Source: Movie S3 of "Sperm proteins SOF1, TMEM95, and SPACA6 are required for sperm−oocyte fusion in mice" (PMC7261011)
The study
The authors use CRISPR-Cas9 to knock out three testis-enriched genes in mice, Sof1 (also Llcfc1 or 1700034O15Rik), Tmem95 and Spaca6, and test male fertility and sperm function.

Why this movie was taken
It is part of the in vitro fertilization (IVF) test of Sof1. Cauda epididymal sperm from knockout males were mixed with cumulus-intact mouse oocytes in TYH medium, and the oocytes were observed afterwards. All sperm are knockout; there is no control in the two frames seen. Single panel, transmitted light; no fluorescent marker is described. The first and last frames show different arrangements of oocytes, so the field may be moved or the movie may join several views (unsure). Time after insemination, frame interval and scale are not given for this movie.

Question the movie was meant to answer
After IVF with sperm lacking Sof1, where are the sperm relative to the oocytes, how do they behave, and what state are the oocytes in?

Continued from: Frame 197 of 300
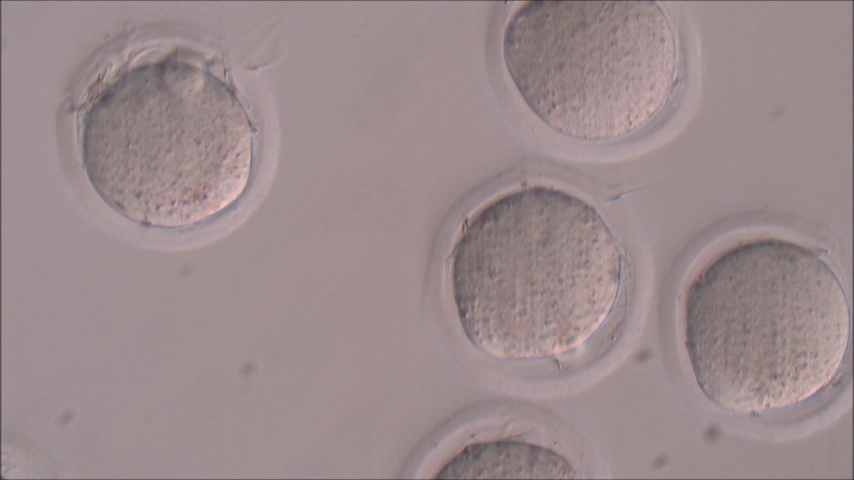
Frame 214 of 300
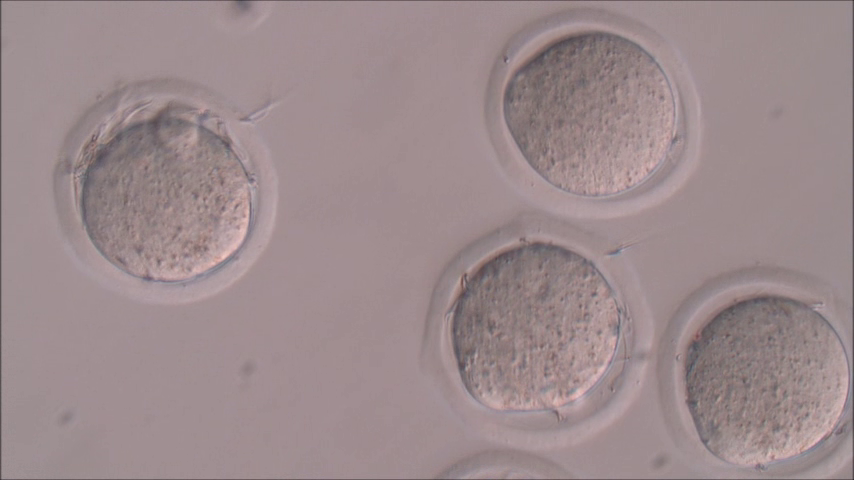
The sperm attached to the outside of the zona are probably still beating. The outward tails on the sperm-crowded egg and the central egg swing about roughly fixed points at the coat, changing between curved, straight and forked outlines. At the end each looks doubled while the egg granules are sharp, so whole-field blur cannot explain the fork; a tail caught in two positions fits better, although overlapping tails remain possible. This strengthens the previous note's case for beating: some Sof1-knockout sperm keep working flagella while anchored by the head, so general loss of motility is unlikely to explain the block.

Beneath the zona, the clustered threads and the forked one at the central egg's flattened edge hold position, bound, confined or spent.

The upper egg, now fully in view, is uncleaved and granular, without evident paired pronuclei. It shows only a few possible sperm at its rim, so visible accumulation varies between eggs at this depth. Failed binding and failed fusion remain unseparated.

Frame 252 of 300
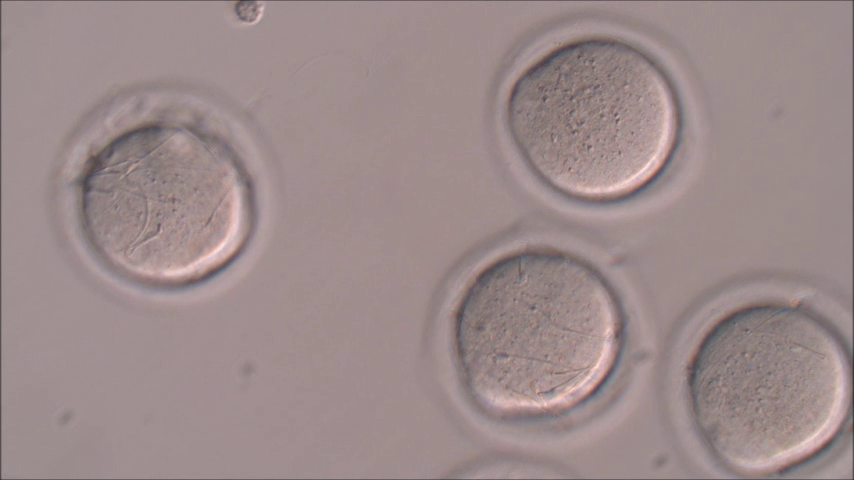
Sof1-knockout sperm keep beating outside the zona while two eggs turn slightly. Before the focus changes, the outward tails on the sperm-crowded and central eggs keep switching shape. The sperm-crowded egg turns by about 1°, and its neighbour beside the central egg rocks by 2–3° back and forth, while the central and upper eggs barely turn. Attached beating sperm probably push them.

As the focus leaves the midplane, sperm appear over the faces of these eggs as well as around their rims, repeating the first group's pattern. The sperm-crowded egg shows many curved, crossing tails and the central egg several, some fanning in from one edge; the neighbouring egg has perhaps one or two. Most run within the egg outline, which fits sperm in the perivitelline space, though some could lie on the outer zona. They hold their arrangement with no obvious beating. A second sperm-like thread, looped and then trailing into the medium, also sits at the sperm-crowded egg's outer coat.

The upper egg shows granules but no clear tails at this depth either, so the variation between eggs is probably real: fewer sperm may have reached or crossed its coat. No pronuclei were evident at the midplane. A block at binding or fusion remains favoured, unseparated here.

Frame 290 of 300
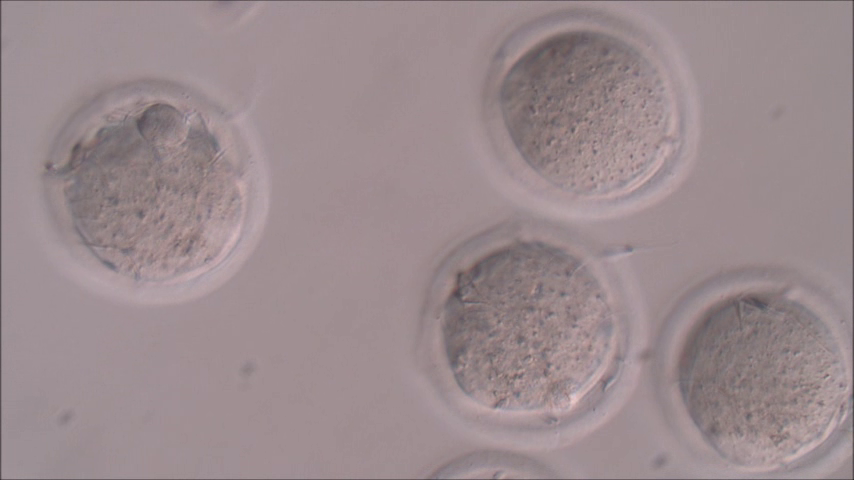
Sof1-knockout sperm surround these eggs at several depths without any evident egg activation. As the focus passes through the midplane and then settles deeper, the tails crossing the eggs' faces disappear and different threads sharpen at the rims, including angular groups on the central egg and its neighbour. These probable perivitelline sperm hold their shapes once the focus settles. Outside the central egg, the anchored tail changes between short, tapered and long straight outlines while the egg granules stay sharp, so it is probably still beating. Another tail moves at the outer coat of the neighbouring egg, which meanwhile turns counterclockwise by about 3°, so that sperm may help drive its turning.

The sperm-crowded egg's rounded body now has a crisp outline, and a smaller granular one appears at the central egg's flattened edge. These are probably polar bodies, and the second could be pressing there, but neither can be identified as first or second.

No paired pronuclei appear at any depth sampled, making a missed focal plane less likely, though early timing remains possible. The upper egg still shows few sperm. Accumulation after zona penetration still favours failed binding or fusion, unseparated here.

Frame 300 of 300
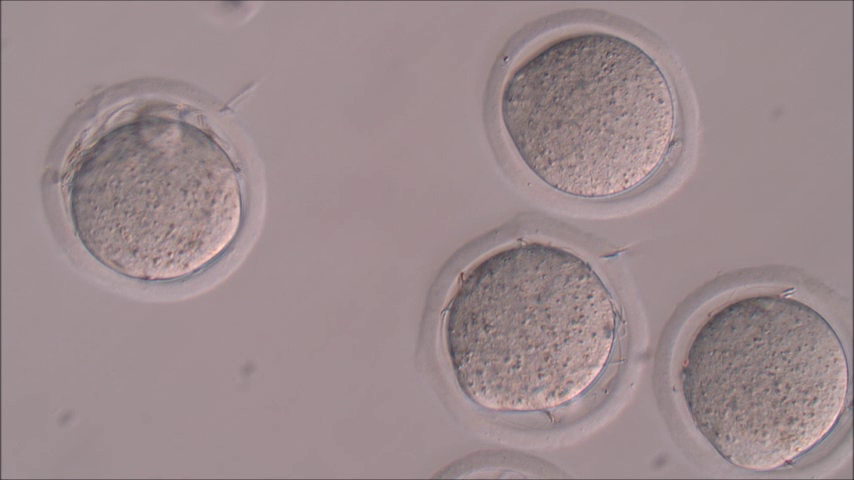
The eggs end the movie uncleaved, with Sof1-knockout sperm collected beneath the zona and no evident sign of activation. As the focus returns to the midplane, the egg membranes sharpen and fine threads lie between membrane and zona on three eggs, most densely on the sperm-crowded one. The upper egg shows perhaps one or two. The cytoplasm is evenly granular, with no paired pronuclei.

Outside the zona, the anchored tail on the sperm-crowded egg swings from curved to nearly upright to slanted, then looks doubled while nearby granules are sharp. At least this sperm is therefore still beating; the changes seen beneath the zona here follow the focus.

The small granular body at the central egg's flattened edge fades while the flattening stays sharp, so it need not be what presses there.

Overall, many knockout sperm probably cross the zona but fail afterwards. The movie cannot separate binding from fusion. In zona-free eggs tested elsewhere, Sof1-knockout sperm bound the egg membrane in normal numbers, acrosome-reacted ones included (PMC8790511), which points to the fusion step.

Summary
In normal mouse fertilization, sperm cross the zona pellucida, bind the egg membrane through IZUMO1 and JUNO, and fuse. Fusion then activates the egg and triggers blocks to further sperm. Here, Sof1-knockout sperm probably reached the space beneath the zona, yet the eggs showed no evident activation. In the first group (frames 1–159), threads that are probably sperm lay between membrane and zona; most held still, but one tail beneath the zona changed shape repeatedly (frames 5–27). At the egg surface (frame 78), many more tails curved across the eggs. One egg turned counterclockwise by about 14° over frames 45–120 while its neighbours barely moved, then swung partly back. A second group (frames 160–300) repeated the pattern, most densely on one egg, while the upper egg showed few sperm. Outside the zona, anchored tails beat (frames 171–300), and two eggs rocked by a few degrees. No egg cleaved or showed evident paired pronuclei. Most other changes came from field movement and refocusing, and elapsed time is unknown.

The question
The movie answers partly. Many knockout sperm are probably in the perivitelline space: frames 1, 117, 196 and 300 show them around the rims, and frames 78 and 252 over the egg faces, where some could lie on the outer zona. Most beneath the zona appear still, but at least one moves there; several anchored outside beat (frames 171, 214, 252 and 300), though two outside first-group eggs do not. The eggs are uncleaved, granular and without evident paired pronuclei, so they look unfertilized, although early timing is possible. This favours failure after zona penetration, at membrane binding or fusion. The movie cannot separate these steps, and without a control it cannot by itself attribute the failure to loss of Sof1. In zona-free eggs tested elsewhere, Sof1-knockout sperm bound the membrane normally (PMC8790511), which points to fusion.

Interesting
Single eggs turn while their neighbours stay still (frames 45–120, 171–183 and 275–286). In mouse IVF, beating sperm held at the zona rotate eggs, mostly counterclockwise (PMC5335560), so knockout sperm probably push here too. Confidence is high for the turning and moderate for its cause, since local currents are possible. Counting beating zona-bound sperm on turning and still eggs, or stopping the flagella, would test it.

Most perivitelline sperm are still, but one tail beneath the zona moves (frames 5–27). Still sperm may be bound, confined or exhausted. In wild-type IVF, motility stops on fusion, but some non-fusing sperm also become immotile in this space (PMC12894720), so stillness does not prove fusion. High-speed imaging, a viability dye and earlier recordings would help.

Sperm number varies between eggs: the sperm-crowded egg holds many, and the upper egg few at all sampled depths (frames 214, 252 and 300). Zona permeability, egg age or chance could explain this, as could an upper egg that was activated and hardened its zona. Full-depth sperm counts with ZP2 cleavage and cortical granule staining would test these ideas.

One first-group egg has a domed patch beside a presumed polar body (frames 1 and 137). It could be a metaphase II spindle region, an early fertilization cone, a peripheral pronucleus or an indented polar body. Confidence in any one is low. DNA and tubulin staining would distinguish them, and preloading eggs with Hoechst would reveal any fused sperm.

